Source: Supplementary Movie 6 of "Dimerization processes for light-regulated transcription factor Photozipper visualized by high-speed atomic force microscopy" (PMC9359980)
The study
The authors use high-speed atomic force microscopy (HS-AFM) to watch single molecules of Photozipper (PZ), a shortened, modified form of the blue-light-responsive transcription factor AUREO1 from the alga Vaucheria frigida. PZ has a light-sensing LOV domain and a DNA-binding bZIP domain joined by a linker. They compare the molecules in the dark and under blue light.

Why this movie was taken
It is the light-condition recording used to track the positions of individual molecules; a separate movie was taken in the dark. Purified recombinant wild-type PZ (about 13 nM) lies on a mica surface in buffer at room temperature; there are no cells and no DNA. Blue light is 450 nm. There is no fluorescent label: the image maps surface height, with brighter colour meaning higher and the dark background being mica. Single panel, 150 × 150 nm, 200 × 200 pixels (0.75 nm per pixel), 0.5 s per frame, 26 frames, played 5 times faster than real time. No clock or scale bar is visible in the frames supplied.

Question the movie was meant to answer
What do individual PZ molecules look like, and how, if at all, do they move on the mica under blue light?

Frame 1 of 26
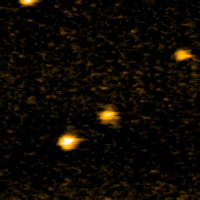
Photozipper is a light switch for DNA binding. Its LOV domain holds a flavin (FMN) that, in other work, forms a bond with a nearby cysteine on absorbing blue light. In a related diatom aureochrome the LOV domain then lets go of the bZIP region and pairs with a second LOV domain (PMC4721966); in PZ, light likewise exposes a pairing surface on LOV, favouring dimers that grip target DNA more strongly (PMC8184817). With no DNA here, the movie asks how illuminated PZ looks and moves on mica, where charged patches such as the basic region probably help hold it.

In this frame, three separate PZ particles lie on the surface, with a fourth cut off at the edge. Each is a compact, globular body roughly 13–17 nm across, broadened by the tip, and probably dominated by folded LOV. The two nearest neighbours sit about 36 nm apart, so they are not in contact. The particle in the pair farther from the centre stands tallest, and the isolated one near the side is lower and smaller; this could reflect dimer versus monomer, or simply orientation. The central molecule has a low fringe around its core, possibly flexible linker or bZIP, though its movement during line scanning could smear it similarly. One frame cannot show mobility or prove that illumination has switched each molecule.

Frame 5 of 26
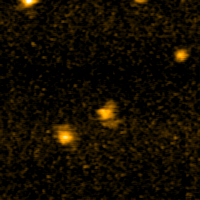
Over these 2 s the illuminated PZ molecules stay weakly tethered and jostle in place rather than travelling, each to a different degree. The isolated molecule barely moves and keeps its compact shape, so it is probably held by several contacts. It also argues against stage drift as the cause of its neighbours' motion. The central molecule shifts about 7 nm, then largely returns, as expected of thermal motion around an anchor.

Its outline changes too, from compact to a slightly lower core with two still lower lobes on one side. This fits flexible linker or bZIP segments beside a folded LOV core, though rotation or motion during scanning could split the outline similarly. Its taller partner shifts only 3–4 nm but drops in height and gains a low fringe, perhaps by tipping over or loosening; no separating subunit is seen. Another particle appeared briefly at the field edge, streaked by its own motion, and is now gone, consistent with weaker adsorption. The pair has not merged, so no dimerisation is seen.

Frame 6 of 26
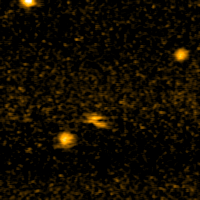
The central PZ molecule breaks into a burst of fast motion, probably because some of its weak contacts with the mica let go while others hold. In 0.5 s it shifts about 9 nm toward its neighbour, narrowing their gap from roughly 35 to 27 nm, still without contact. Its rounded core becomes two thin, offset streaks. The tip crosses a molecule this size in only about 40 ms, so the streaks probably record jumps of several nanometres within that time, with thermal motion the likely driver and a nudge from the tip possible. Two separating domains or subunits cannot be excluded, but this weakens the earlier reading of its side lobes as linker or bZIP.

The neighbour moves only about 2 nm and its fringe switches sides, as if rocking on its anchor; its slightly lower peak follows a darker local background, so its height need not have changed. The isolated molecule stays fixed, ruling out drift. A particle at the field edge is gone, having either detached or moved out of view.

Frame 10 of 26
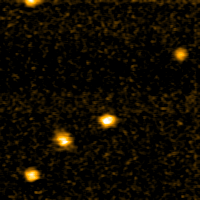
The mica now catches another PZ molecule, while the central one regains a firmer hold. The newcomer, probably from solution or just outside the field, first shows as two streaks about 7 nm apart, then as a slanted streak roughly 10 nm away. After about 16 nm more travel, it is imaged as a compact globule like the others. It probably slides or hops on few contacts until more form, and the tip may help move it.

The central molecule's streaks became one rounded body within 0.5 s, so motion explains them better than two parts coming apart. It then moved back over 2 s, reopening the gap to its neighbour from about 27 to 36 nm: their approach ended without pairing. It now stands taller, while the neighbour rose, then fell and looks split, keeping a shifting low fringe that could be flexible segments or motion. Such changes weaken the earlier use of height to suggest dimer versus monomer. The isolated molecule stays put.

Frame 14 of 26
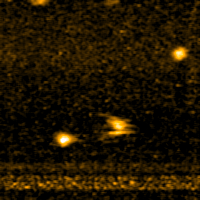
Weak, reversible contacts let PZ switch between holding and slipping. The newcomer stays put for another 0.5 s, then is gone from its site at the next scan. A particle clipped by the nearby field edge could be the same molecule sliding out, but it too is gone 0.5 s later, so desorption remains possible. My earlier suggestion that it settles by gaining contacts was premature: its hold was brief.

The central molecule keeps its position for about 1 s, is then imaged as two offset streaks about 5 nm apart, and finally jumps roughly 10 nm and spreads into several streaks. Slipping within the scan explains the paired streaks best, because the two LOV domains of a PZ dimer sit only about 2–3 nm apart in a companion close-up recording, but a two-lobed dimer cannot be excluded. This second burst widens the gap to its neighbour from about 36 to 40–42 nm, fitting random thermal motion, perhaps helped by the tip, rather than attraction.

The neighbour's core stays within a nanometre or two while its low fringe changes sides, modestly supporting flexible segments around an anchored core, though rocking remains possible. The isolated molecule holds; its apparent rise coincides with a shifted background height, so it need not be conformational.

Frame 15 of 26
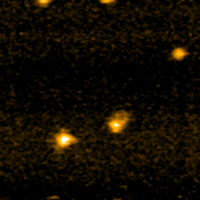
The central PZ molecule regains its hold on the mica within 0.5 s, ending its second burst. The frayed streaks give way to a smooth body whose tall core lies only 2–3 nm from the brightest streak and about 40 nm from its neighbour, so it re-anchors near where it jumped instead of returning. This again shows that its contacts break and re-form quickly.

A broad, lower lobe now extends about 8 nm from the core, away from the neighbour. Because it is continuous across many scan lines, it modestly revives the idea of linker or bZIP beside a folded LOV core. A second subunit lying flat, or a slower shift during the scan, would look similar.

The neighbour's core stays within a nanometre while its fringe spreads to several sides, and the isolated molecule holds. Its apparent drop follows the darker background, so it needs no structural change. Two particles clipped by the field edge shift about 3 and 5 nm in opposite directions, consistent with independent jostling rather than drift.

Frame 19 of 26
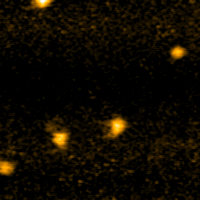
The central PZ molecule wanders around its new anchor without tearing loose as it did in its two bursts. Its core moves in steps of about 2–7 nm, carries the gap to its neighbour from about 40 to 47 nm, then returns to within 2 nm of its start, as expected of tethered thermal motion. The core stays compact in each scan while its low lobe moves to a different side every 0.5 s, once as thin streaks. A mobile linker or bZIP segment now looks more likely, though rocking or mid-scan slips could still produce it.

The neighbour holds within about 1 nm for 1.5 s, then shifts 2–3 nm, looks lower and gains a flat edge, probably from slipping mid-scan. A compact particle appears at the field edge about 46 nm from it in a single scan, from solution or outside the field, while two others seen at the edges have gone. The isolated molecule stays put. No pairing is seen.

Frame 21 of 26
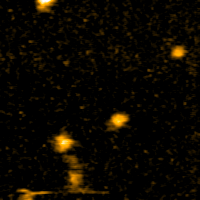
Loosely held PZ is now sweeping across the mica between its anchored relatives. The compact particle at the field edge leaves its site within 0.5 s, and separated streaks appear roughly 15–30 nm away, probably the same molecule hopping. By the next scan a smeared column about 25 nm long lies beside the neighbour. That is longer than any compact PZ here, so it is better read as a molecule sliding during the scan than as an extended one. It ends at almost the same scan lines where another streaked particle begins about 35 nm away, and on those few lines thin streaks run out sideways along the scan direction, together spanning some 60 nm. One molecule carried along the scan lines within about 10 ms, probably with the tip's help, explains this best, though two molecules remain possible.

The neighbour's flat edge is gone within 0.5 s and it briefly stands tall, supporting a mid-scan slip. It then moves about 4 nm, broadening and lowering, but a gap still separates it from the visitor, so no pairing is shown. The central molecule drifts only 2–3 nm per scan while its low lobe switches sides, and the isolated one stays fixed.

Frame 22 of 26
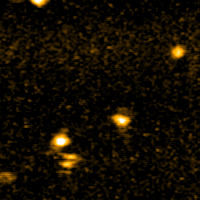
The mobile PZ molecule stays near the anchored neighbour without visibly joining it. Its 25 nm smear gives way to three offset streaks spanning about 15 nm, nearer the size of one molecule, so it probably now hops within a small area on a few short-lived contacts. Its brightest streaks lie about 14–18 nm from the neighbour's core. At that range, tip broadening could hide a brief touch, but no merged body forms.

The neighbour shifts only 2–3 nm, becoming more compact and much taller. The background also looks higher, but the isolated molecule rises far less, so the neighbour has probably tipped upright or drawn in loose segments. The central molecule also moves 2–3 nm and rises, now with low lobes on two sides.

A particle at the field edge, about 20 nm from the previous frame's streaked one, again begins near the scan lines where the visitor ends. One jumping molecule or two therefore remain possible.

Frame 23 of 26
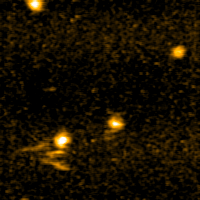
The mobile PZ molecule loosens again: its confined hopping beside the anchored neighbour gives way to fast sliding. The three offset streaks become thin, lower, slanted ones, spread about 40 nm along the scan lines. A slant means position shifts steadily from line to line, and each line takes only about 2.5 ms, so the longest streak probably records roughly 25 nm of travel in some 20 ms. An extended chain could look similar, but the breaks and opposing slants fit repeated sliding better, perhaps tip-assisted. One streak reaches toward the edge where the other particle has now vanished, modestly favouring a single roaming molecule over two.

Streaks pass within about 10 nm of the neighbour's core, and for the first time no bare mica is resolved between them, so a brief contact is possible, although tip broadening would fill so narrow a gap. The neighbour stays tall and shifts under 2 nm, so no stable pairing is seen. The central molecule moves about 5 nm toward it, narrowing their gap from 48 to 42 nm, with its low lobes now mainly on one side. The isolated molecule stays fixed.

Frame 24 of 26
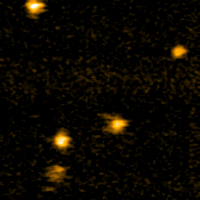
The mobile PZ molecule regains a partial hold, and its roaming shrinks to jitter around one place. The long slanted streaks, spread over about 40 nm, become a low, ragged patch about 16 nm across, close to one molecule's size and a few nanometres from where the last streak ended. Its uneven edges suggest small hops from line to line on a few contacts, and a faint streak just beyond it may be a late slip. It looks lower than the anchored molecules, as a monomer beside dimers would, though lying flat or moving under the tip would lower it too. With only one mobile body now visible, a single roaming molecule is modestly favoured.

The patch sits about 25 nm from the neighbour with bare mica between them, so their close passes produced no lasting pairing. The neighbour's core stays within a nanometre; its apparent drop partly follows the darker background. The central molecule shifts only 1–2 nm but broadens, and its low material switches sides, reaching about 17 nm as a thin streak: flexible segments or brief slips. The isolated molecule stays fixed.

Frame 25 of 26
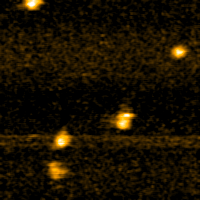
The mobile PZ molecule keeps its new place for a second scan while the central one starts slipping again, so holding and loosening occur side by side. The ragged patch beside the neighbour moves only about 2 nm, and the slip streak beyond it is gone. The patch is now more continuous and looks taller, perhaps with more contacts made, though part of that rise follows the higher background. Its edge remains uneven and bare mica still separates it from the neighbour, about 23 nm away, so no pairing is seen.

The central molecule moves about 4 nm away from its neighbour and now shows two peaks about 7 nm apart. The smaller is a thin, offset streak a few scan lines deep, so a jump within some 20 ms is the likelier cause. The two LOV domains of a PZ dimer sit only about 2–3 nm apart in a companion close-up recording, so a dimer's paired lobes fit this wide spacing less well. It stands taller although its local background is dark, perhaps having tipped upright. The neighbour's core and the isolated molecule stay within about 1 nm.

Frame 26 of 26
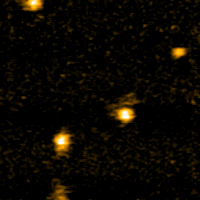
The mobile PZ molecule breaks loose again, so its hold near the neighbour lasted only about a second. Its patch is gone, and a low, ragged body appears about 17 nm farther from the neighbour, cut off by the field edge. This is probably the same molecule hopping on few contacts, although loss of one and arrival of another would look alike.

The central molecule is again one tall, rounded body, its core within about 1 nm of the thin offset streak. That favours a jump over two separating subunits. Its top now carries two shallow peaks 2–3 nm apart, close to the spacing of paired LOV domains in a PZ dimer, though the dip is slight. Faint, streaky material reaches about 13 nm from its core, perhaps flexible linker or bZIP, or brief slips. The neighbour's core stays within 1 nm while its low fringe switches sides; the isolated molecule holds, its apparent drop following the darker background.

Over 12.5 s, illuminated PZ ranges from anchored to roaming, with no stable pairing seen to form. In the companion dark recording PZ roams far more, so blue light probably steadies PZ on mica, perhaps through dimers, instead of causing this mobility.

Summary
In other work, blue light acting on Photozipper's flavin-bearing LOV domain exposes a pairing surface, favouring dimers and DNA binding (PMC8184817); in a related aureochrome it also frees bZIP from LOV (PMC4721966). Here, without DNA, PZ is held by reversible contacts with mica, probably partly through charged regions, and thermal motion tests them.

The central molecule shifts in place for 2 s, bursts into streaks at 2.5 s, is compact again by 3 s, moves back by 4 s, and jumps about 10 nm in a second burst by 6.5 s. It re-anchors within 0.5 s, then wanders around that site, ending 13 nm from its start. Its neighbour and the isolated molecule end only 3–4 nm from theirs, with small common drift possible. One newcomer appears at 3.5 s, is compact by 4.5 s and has left its site by 5.5 s. A mobile particle, probably another molecule, hops and slides near the neighbour from 9.5 s, holds around 11.5–12 s, and has probably hopped away by 12.5 s. The central pair's gap widens from 36 to 52 nm without stable pairing.

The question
PZ molecules appear as compact, tip-broadened globules, sometimes with a low, changing fringe (frames 1, 10, 19). Their motion is clear and uneven: the isolated molecule stays almost fixed, the central one wanders and jumps (frames 6, 14, 19, 26), and a weakly held one slides (frames 20–23). Identity is uncertain when particles vanish between scans or cross the field edge. The companion dark movie differs strongly. There only about 20% of detected particles have one within 4 nm of the same place 0.5 s later, against 74% here, and about 3% against 66% after 4 s; dark particles also look smaller and lower. In the dark-to-light movie, larger particles become common after minutes of illumination, and another light movie shows two particles merging. So PZ under light is probably steadier because more of it is dimeric. These are few recordings with different densities; height alone does not assign each particle, streaks mix movement with shape, and tip pushing remains possible.

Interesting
First, neighbouring molecules keep different mobilities for seconds, yet the central one switches between holding and slipping. This could reflect orientation, oligomeric state or uneven mica. Relaxation of the lit state is an unlikely cause, because in PZ and its mutants it takes minutes (PMC8184817) and the light stays on. The isolated molecule is the lowest of the three tracked yet the steadiest, so height alone does not predict hold. I am confident of the difference, not its cause. Vary salt, surface and tip force, and compare a dimerisation-deficient mutant.

Second, low material changes sides around fairly stable cores (frames 15–19, 26). It could be mobile linker or bZIP; confidence is moderate to low, because slips look similar. Image bZIP-deleted and linker-shortened PZ at faster line rates.

Third, the mobile particle passes within about 10 nm of the neighbour's core, with no bare mica resolved between them in one scan, yet no stable pairing follows (frames 22–24). Contacts may be too brief, adsorption may hide the pairing surfaces, or the neighbour may already be a dimer. I am fairly sure no lasting merger occurs, but unsure why. Test zipper and LOV-interface mutants and crosslinked dimers, measure particle volumes, and add target DNA.

